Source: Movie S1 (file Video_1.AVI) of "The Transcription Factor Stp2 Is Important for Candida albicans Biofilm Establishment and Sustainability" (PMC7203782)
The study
The authors compare wild-type C. albicans (SC5314) with a strain lacking STP2, a transcription factor that responds to external amino acids and activates amino acid permease genes, and test what it does at different stages of biofilm formation.

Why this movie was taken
It follows biofilm growth in a microfluidic device (Bioflux 1000) under constant medium flow. Yeast cells in RPMI medium were seeded into two parallel channels, left for 90 min at 37°C without flow, then flushed briefly to remove non-adherent cells. Flow was then set to 0.2 dyne/cm². Upper channel: wild type; lower channel: stp2 mutant (both labelled). The dark horizontal lines are channel edges. Grey-scale images without fluorescent markers, 10× magnification. The paper states one image every 20 min over 24 h, but the file has 49 frames and its printed clock is faint, so the exact interval is unsure. No scale bar is visible.

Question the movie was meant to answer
How do attached cells, their shape and channel coverage change over time under flow, and do the two strains differ?

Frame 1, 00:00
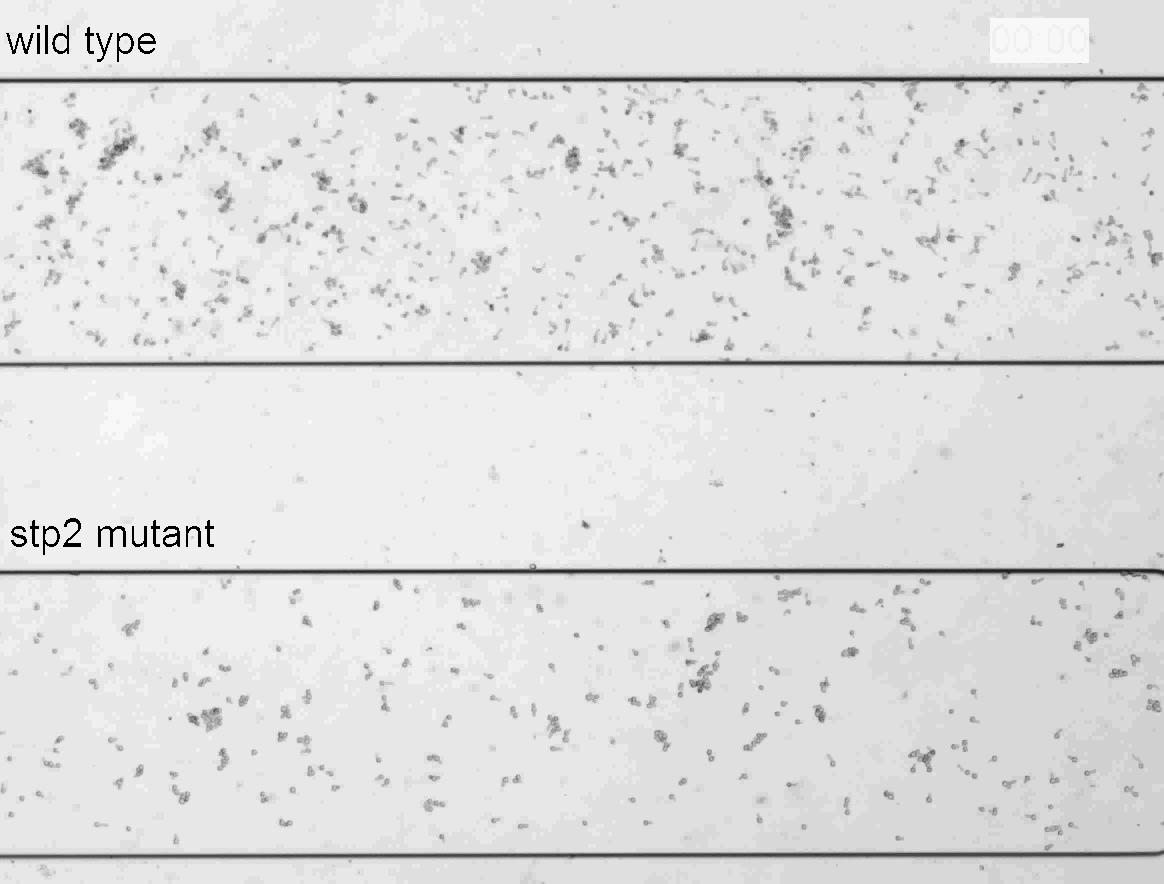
Candida albicans is at the founding stage of a biofilm here: yeast cells have stuck to the channel floor during 90 min without flow and must now hold on and grow under shear. In other work, cell-wall adhesins such as the Als proteins and Eap1 anchor the yeast, and warmth plus RPMI (37°C, near-neutral pH, amino acids) triggers germ tubes that elongate into hyphae, whose adhesins, including Als3 and Hwp1, bind cells into a mat. Stp2 links this to nutrition: external amino acids activate the SPS sensor, which clips Stp2 so that it enters the nucleus and switches on permease genes. The experiment asks whether a biofilm can be built without that response while flow keeps renewing medium and removing weakly held cells.

Both strains start as scattered single cells and small clumps with most of the surface bare, but wild-type cells are clearly denser. Many wild-type cells already carry a short projection, probably a germ tube, whereas mutant cells look mostly round or budded. Losing Stp2 may therefore weaken early adhesion or delay germination, and fewer germ tubes could itself mean poorer grip. Unequal seeding or flushing could also explain the density gap, so later coverage must be judged against this unequal start.

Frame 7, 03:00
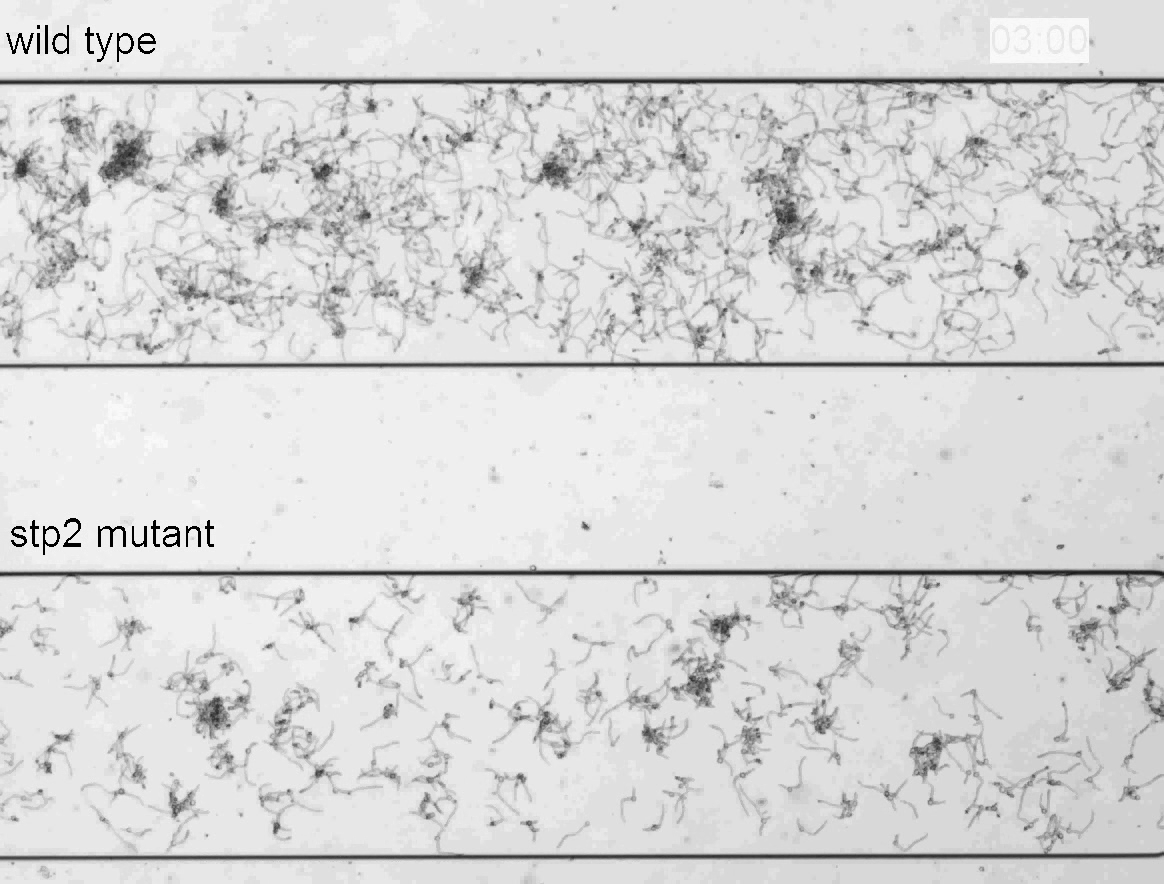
Both strains have switched from yeast to hyphal growth, and the mutant runs about half an hour behind rather than growing visibly slower. Isolated mutant filaments gain about half as much length as wild-type ones in the first half hour, then extend at a similar pace up to 1 h, the last time wild-type filaments can be followed singly. This points to late germination more than slow extension. Wild-type hyphae cross neighbours by about 1.5-2 h and form a loose mesh over roughly 37% of the floor by 3 h; mutant hyphae remain in mostly separate tufts over about 17%. Twofold fewer founders plus the delay could explain most of that gap.

Hyphae extend by delivering membrane and wall material to the tip, so coverage can rise without new cells settling. Amino acids are the main nitrogen source in RPMI, so the mutant's pace suggests that residual uptake or stored nitrogen suffices so far. Nearly every founding cell or clump in both strains still marks its place, so the density gap was set before the first image, by seeding, attachment or the flush, not by later loss.

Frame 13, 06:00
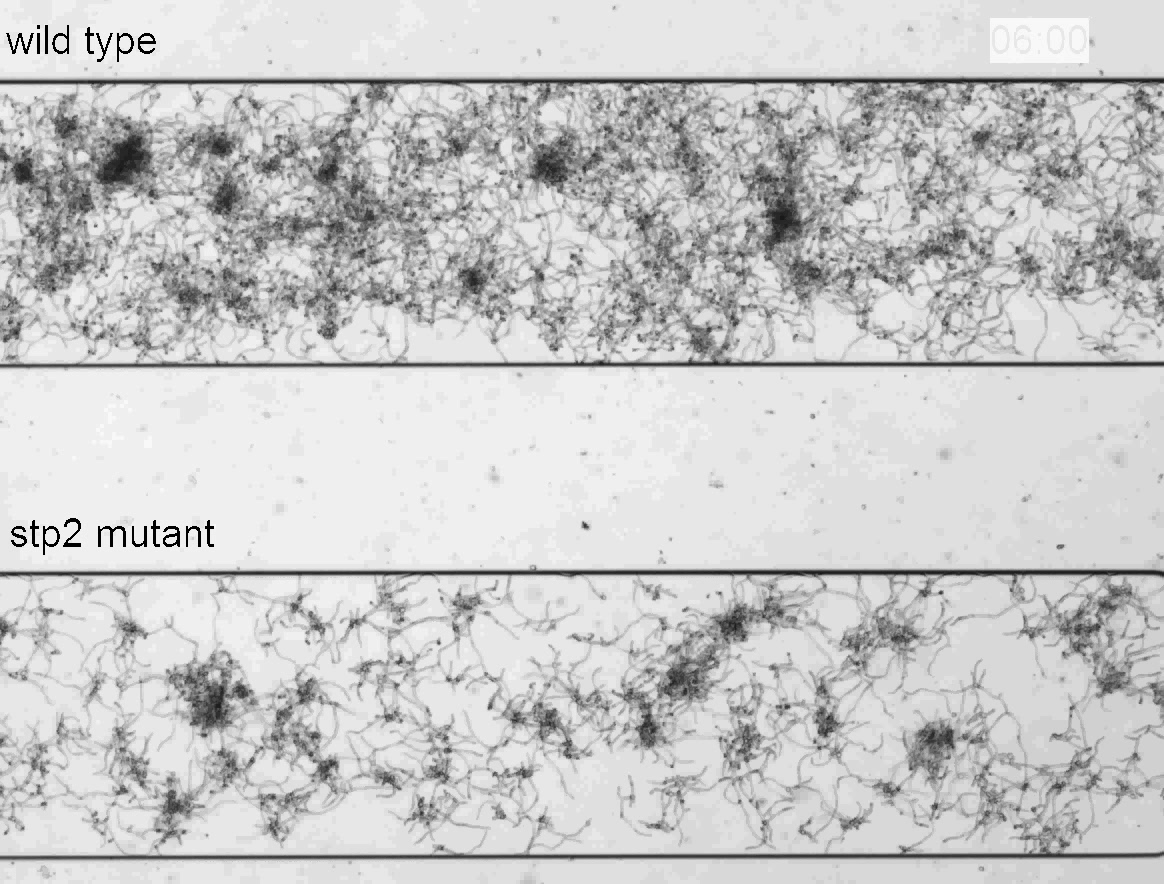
The wild-type biofilm is moving from a loose mesh to a thickening mat, covering about 72% of the floor, while the mutant connects its colonies and reaches about 39%. Wild-type hyphae keep extending and probably branching, so gaps fill and the areas around the founding clumps darken as filaments overlap in depth. Small dark bodies multiply along hyphae in both strains, roughly in proportion to founder number; they could be lateral yeast buds, new branches or upward-growing tips seen end-on. Filaments stay sparse beside one wall, where some early strands shift or disappear, perhaps drawn into the mat or moved by flow.

Mutant hyphae bridge neighbouring tufts and merge two clumps into a band, yet much floor stays bare. Their largest connected network now spans as much floor as the wild type's did at 3 h. Light-blocking biomass nevertheless rises about 2.7-fold in both strains over these three hours, so the mutant grows at about the same proportional rate from a smaller, later start. Overlapping hyphae make the dense wild-type mat harder to measure, so a modest growth defect could still be hidden.

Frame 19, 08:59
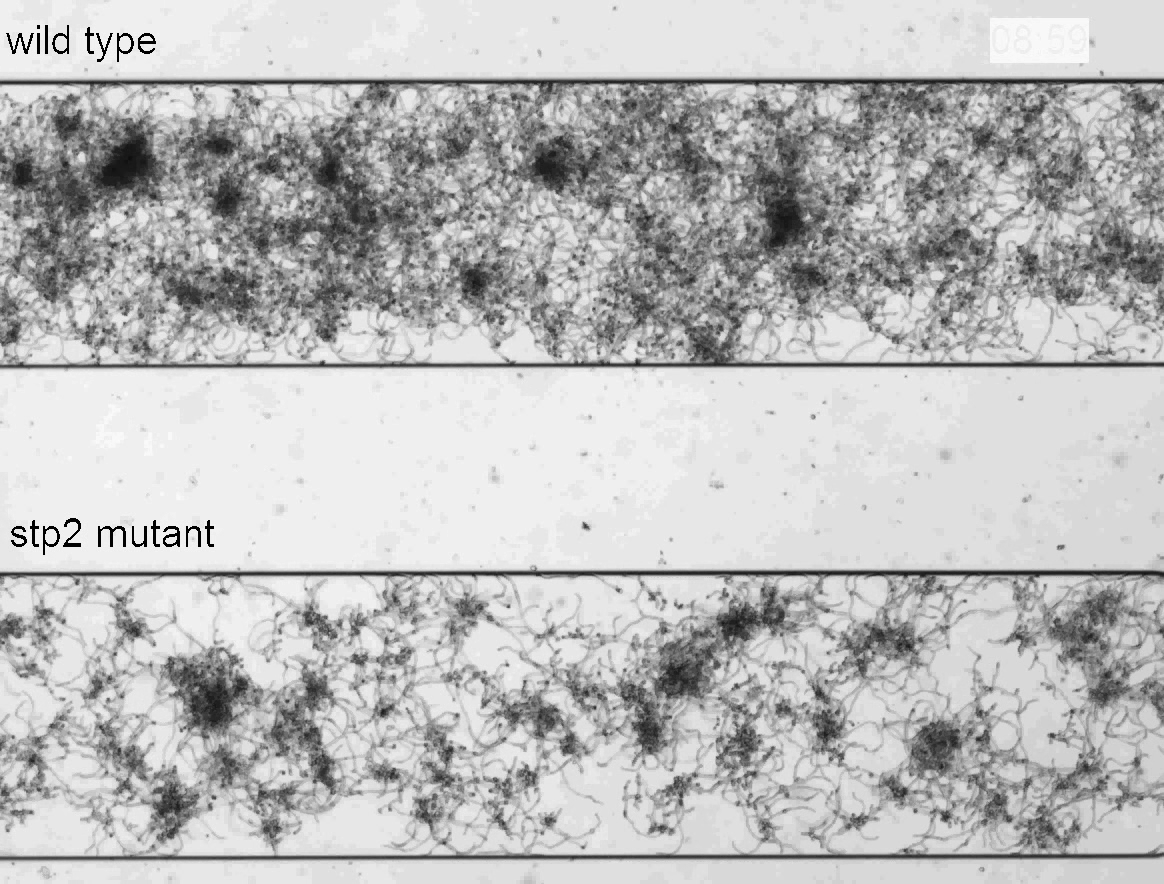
The wild-type biofilm now grows mainly by thickening in place rather than by claiming new floor. About four-fifths of its new biomass lies over floor already covered, and dense patches spread from the founding clumps until many merge, so the mat probably has several overlapping layers. The strip beside one wall closes only in part, and many of its looped hyphae keep their positions. Coverage still follows where founders settled, perhaps because new branches and buds add mass mostly within the mat.

The mutant keeps pace in proportion to its size: its light-blocking biomass grows about 1.8-fold against 1.7-fold in the wild type, and its coverage climbs from about 39 to 58%. About half of this growth still goes onto bare floor; the rest darkens existing tufts. Small dark bodies continue to multiply along its hyphae; buds, branches and upward tips remain possible. Large clumps in both strains stay put, so poor holding after attachment is unlikely to explain the thin coverage. Fewer founders and a late start fit better, and a growth defect from poor amino acid uptake is not evident at this stage.

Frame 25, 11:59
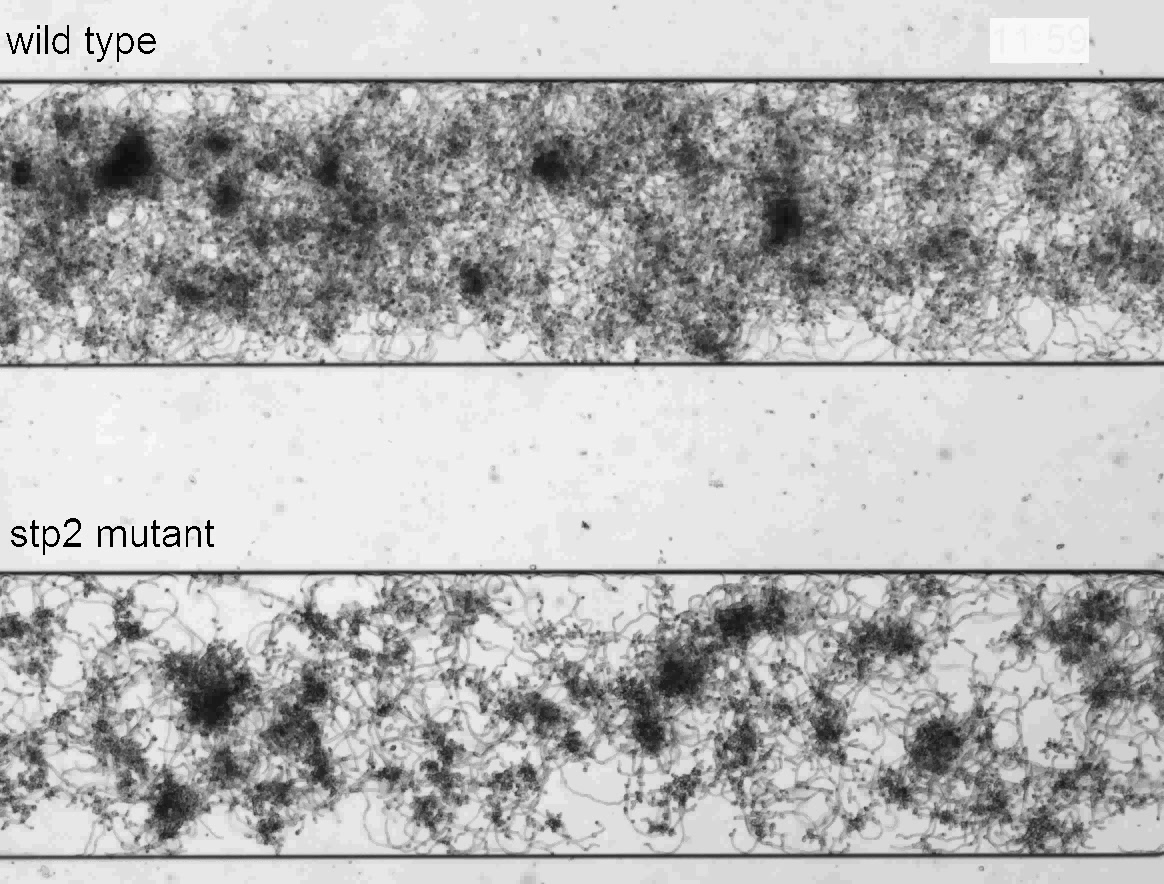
The wild-type biofilm stops growing rather than fading into a plateau: its light-blocking biomass rises steadily until about 9.5-10 h and then levels off within about an hour. The stop travels along the channel, crossing the field in roughly 40 min. A limit carried by the medium would do this, such as a nutrient or oxygen used up, or waste added, by cells upstream; crowding alone would not obviously produce such a sequence, although the areas that stop first are also thinner. The flow direction is not visible, so which end is downstream is a guess. The mutant keeps growing throughout, so a failure shared by both channels is unlikely. The sparse wild-type strip stays open.

Mutant biomass increases by about half. The bodies along its hyphae multiply into clusters, most likely lateral buds or short branches, and about three-quarters of the gain falls on floor already covered, while coverage reaches about 70%. At a similar total biomass the wild type had covered about 82%, so the mutant is patchier and not merely later. Sparse founding could cause this, as could limited hyphal spread. No large clump detaches in either strain.

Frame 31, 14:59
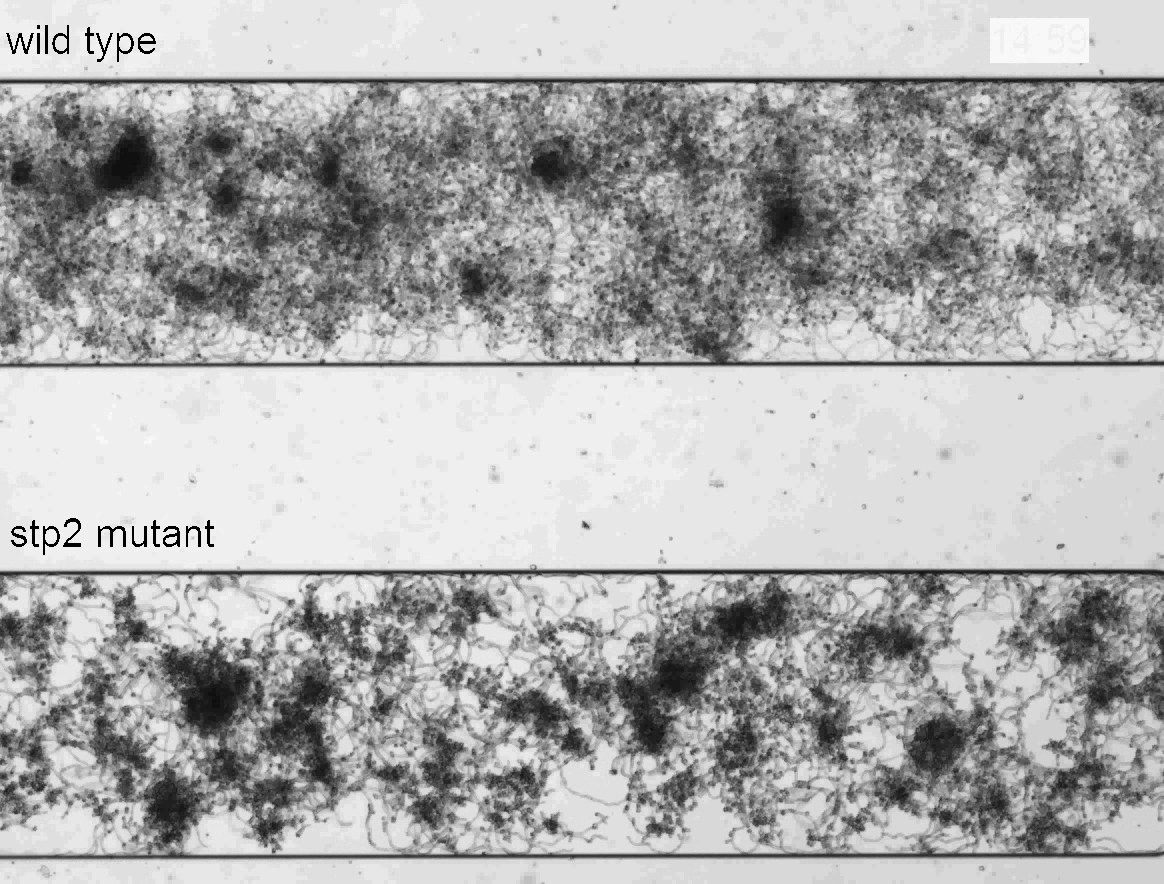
The mutant now undergoes the same kind of arrest as the wild type, about four to five hours later. It first adds biomass fast: rounded bodies multiply into grape-like clusters and neighbouring tufts thicken toward one another. Growth then stops between about 13.5 and 15 h, travelling along the channel in the same direction as the wild-type arrest. This again suggests medium spent by cells upstream, or another limit carried along the channel. Total light-blocking biomass is then close to the wild type's at its own arrest, although this is not a calibrated mass. About a fifth of the mutant's floor is still bare, so lack of space is not the cause.

Such clustering favours lateral yeast budding over upward tips seen end-on. In other work, subapical compartments of hyphae bud yeast while the tips extend (PMC6106089), so new mass accumulates locally. Whether losing Stp2 shifts growth from extension toward budding remains a guess, since the dense wild-type mat could hide similar clusters.

The wild-type mat stays close to a steady state, darkening by only a few per cent.

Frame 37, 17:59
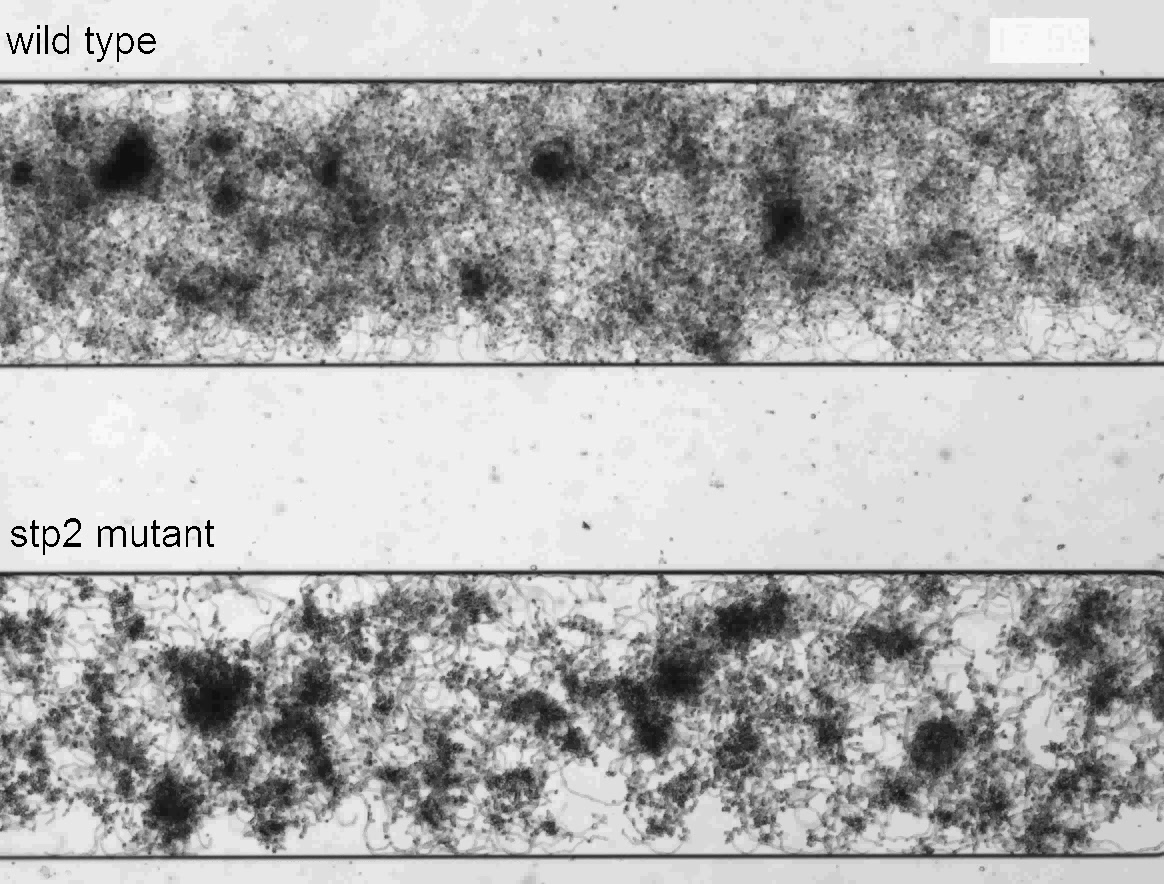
Both biofilms are now on a plateau, with their architecture held in place under flow. The wild-type mat keeps its dense patches and even texture and darkens only slightly. In the thin strip beside one wall some hyphal loops have shifted, and strands now cross a gap that had been open, through late extension or flow rearranging loose filaments.

The mutant, arrested at the start of this interval, gains only about 4% in light-blocking biomass and about 2 points of coverage, to some 80%. Its grape-like clusters and dark clumps look much the same, and only a few loose hyphae change position. Bare floor is still available, so space does not hold it back. Medium supply may, despite the flow, because growth stopped in sequence along the channel in both strains. Poor amino acid uptake per cell would slow growth, but it does not by itself explain a sudden, travelling stop. Alternatively, some budding continues and new yeast wash away; in other work, C. albicans biofilms under flow release yeast from their upper hyphal layers (PMC6106089), though such release is not resolved here. The gap in coverage is now small but nearly fixed.

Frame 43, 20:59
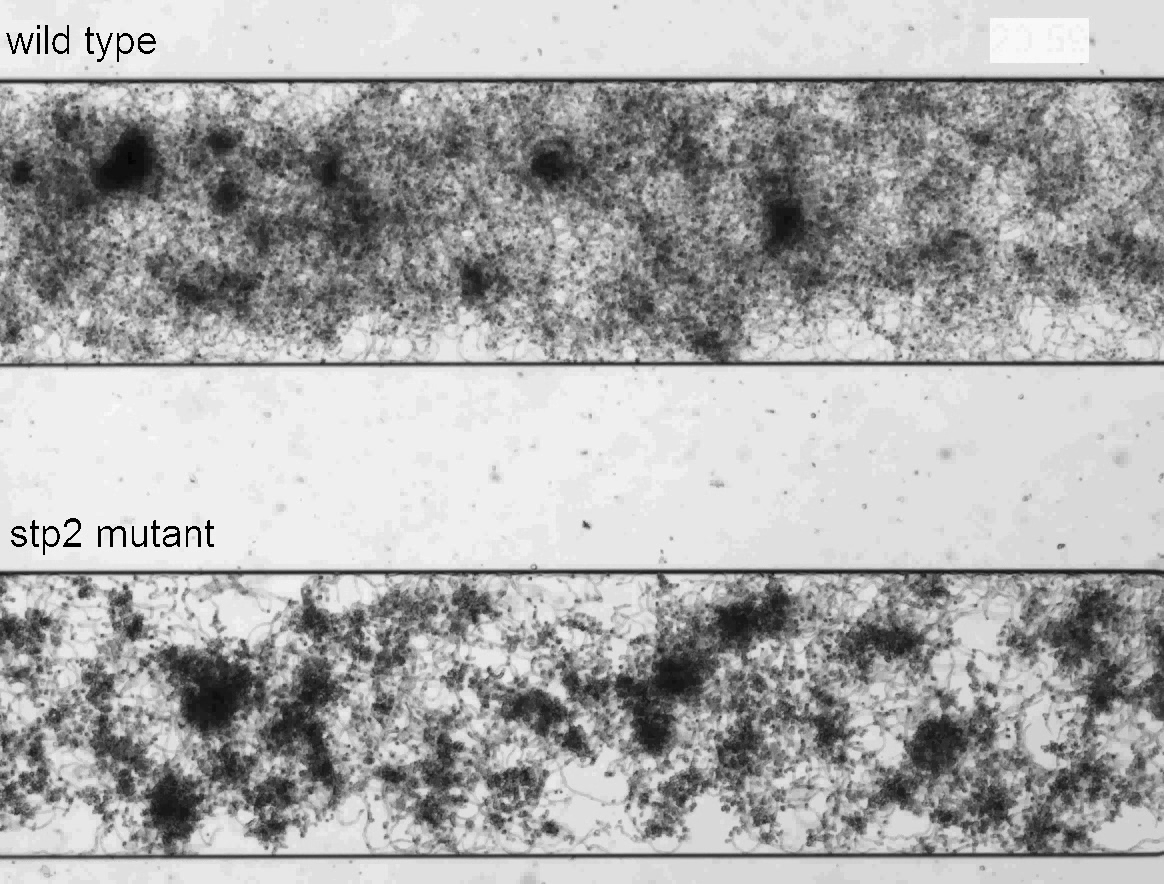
Both biofilms stay on their plateau, and the mutant's looks more like halted growth than rapid replacement of lost cells. The clusters of rounded bodies along mutant hyphae keep nearly the same arrangement for three hours. If budding were brisk and the new yeast were washing away, cells within these clusters should keep appearing and vanishing. Some release between images, or from the upper surface, could still go unseen, so this only tilts the balance toward low net growth. Exhausted medium remains a likely cause after the earlier travelling arrest, and poor amino acid uptake could add to it.

Only loosely held mutant hyphae clearly move: a few free strands bend or shift along the edges of bare areas, most likely pushed by flow, while the clumps behind them stay anchored. Adhesins and probably secreted matrix therefore still hold the established mutant biomass at this shear, although it spreads very little.

The wild-type mat darkens by only about 4%, with slight rearrangement of loops in its sparse strip. Coverage stays near 94% against about 81% in the mutant.

